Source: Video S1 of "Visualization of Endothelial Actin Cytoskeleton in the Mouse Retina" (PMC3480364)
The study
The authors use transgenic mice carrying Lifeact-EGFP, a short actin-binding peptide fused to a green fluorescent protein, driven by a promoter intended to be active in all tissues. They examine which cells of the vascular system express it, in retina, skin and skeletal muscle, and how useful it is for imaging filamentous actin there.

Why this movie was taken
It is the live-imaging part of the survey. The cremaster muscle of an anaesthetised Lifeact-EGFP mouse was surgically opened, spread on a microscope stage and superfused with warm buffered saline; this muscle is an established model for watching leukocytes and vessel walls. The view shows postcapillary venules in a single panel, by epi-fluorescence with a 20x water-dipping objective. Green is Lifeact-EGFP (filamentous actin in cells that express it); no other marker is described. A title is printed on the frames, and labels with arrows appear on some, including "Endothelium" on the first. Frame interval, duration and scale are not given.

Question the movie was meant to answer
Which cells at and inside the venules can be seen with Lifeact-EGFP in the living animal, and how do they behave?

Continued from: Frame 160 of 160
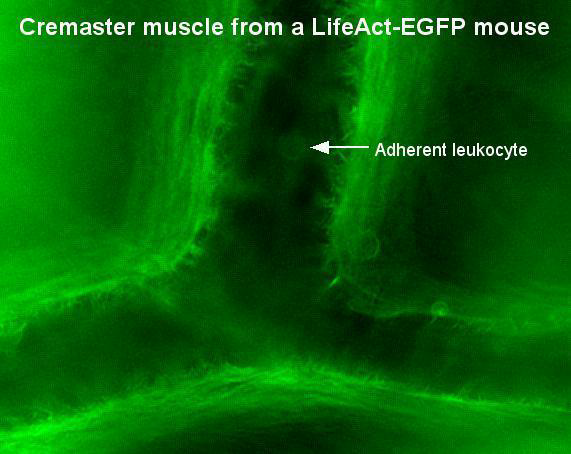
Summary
Postcapillary venules collect blood from capillaries, and their wall is where leukocytes leave the blood. Here the upright and right limbs drain into the left limb, as moving cells show. Nearest the vessel's widest level (frame 1, less fully frame 91), actin-rich endothelium lines all three limbs. As focus moves onto the curved wall (frames 25–33), lengthwise bundles, probably endothelial stress fibres, give way to short, branched processes labelled mural cells, probably pericytes. These form an open net over the upright limb (frames 109, 123–148). Its forks and gaps return unchanged, so the apparent narrowing and growth are focus effects.

Inside, one leukocyte holds its site throughout: a faint patch from about frame 5, a clear disc in frames 26–27, 54–56, 106 and 150–156, consistent with firm adhesion. Two marked cells roll from the right limb to the left (frames 47–87). A third descends the upright limb from about frame 141 and leaves through the left limb (to 157). Unlabelled cells also pass along the left limb (frames 10–13, 48–52, probably 59–61 and 76–77). Surgery may have triggered the rolling, since exposing the cremaster induces P-selectin-dependent rolling in other work (PMC3102115); integrins probably hold the arrested cell. Neither molecule is imaged. No cell is seen crossing the wall.

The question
Largely yes. Endothelium (frames 1, 91) and mural cells (frames 33, 99, 131) are clearly visible in the living animal, and both look structurally stable. Their separation rests on shape, depth and the authors' labels, since there is one marker. Leukocytes are much dimmer than the wall but can be followed: each marked cell is seen as a pale rounded body, about one sixth of the lumen's greatest apparent width, moving with its arrowhead. Without a time interval or scale, absolute speed cannot be measured, and rolling rests on slow, uneven movement and the authors' labels. Leukocyte type, actin dynamics and wall crossing are not shown.

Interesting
1. All three marked cells travel faster in the left limb; the second goes from a quarter to two thirds of its diameter per frame in the junction to more than one. Joined inflow from the right and upright limbs may raise shear there. Confidence is moderate, because focus varies and cells are few. Labelled leukocytes, tracer beads and known frame times would allow rolling speed to be compared with local flow.

2. Rounded outlines in or beside the right wall and near the right corner stay put. The bright ring (frames 75, 160) is about two thirds, and the small profile beside the upright limb (frames 47, 110) about half, the diameter of a labelled leukocyte; the ring appears joined to a strand. Pericyte bodies or processes are therefore more likely for these two, while the larger outline in the adjacent wall is near leukocyte size. Confocal stacks with NG2 or PDGFRβ, CD45 and a nuclear marker would decide.

3. The mural net keeps its gaps, and the adherent leukocyte lies beneath mural strands in projection (frames 106, 109). In inflamed cremaster, gaps between pericytes enlarge and neutrophils use them (PMC3448630). Whether the stable gaps here would guide a later exit is speculative. Three-dimensional imaging with neutrophil and basement-membrane markers, before and after an inflammatory stimulus, could test it.

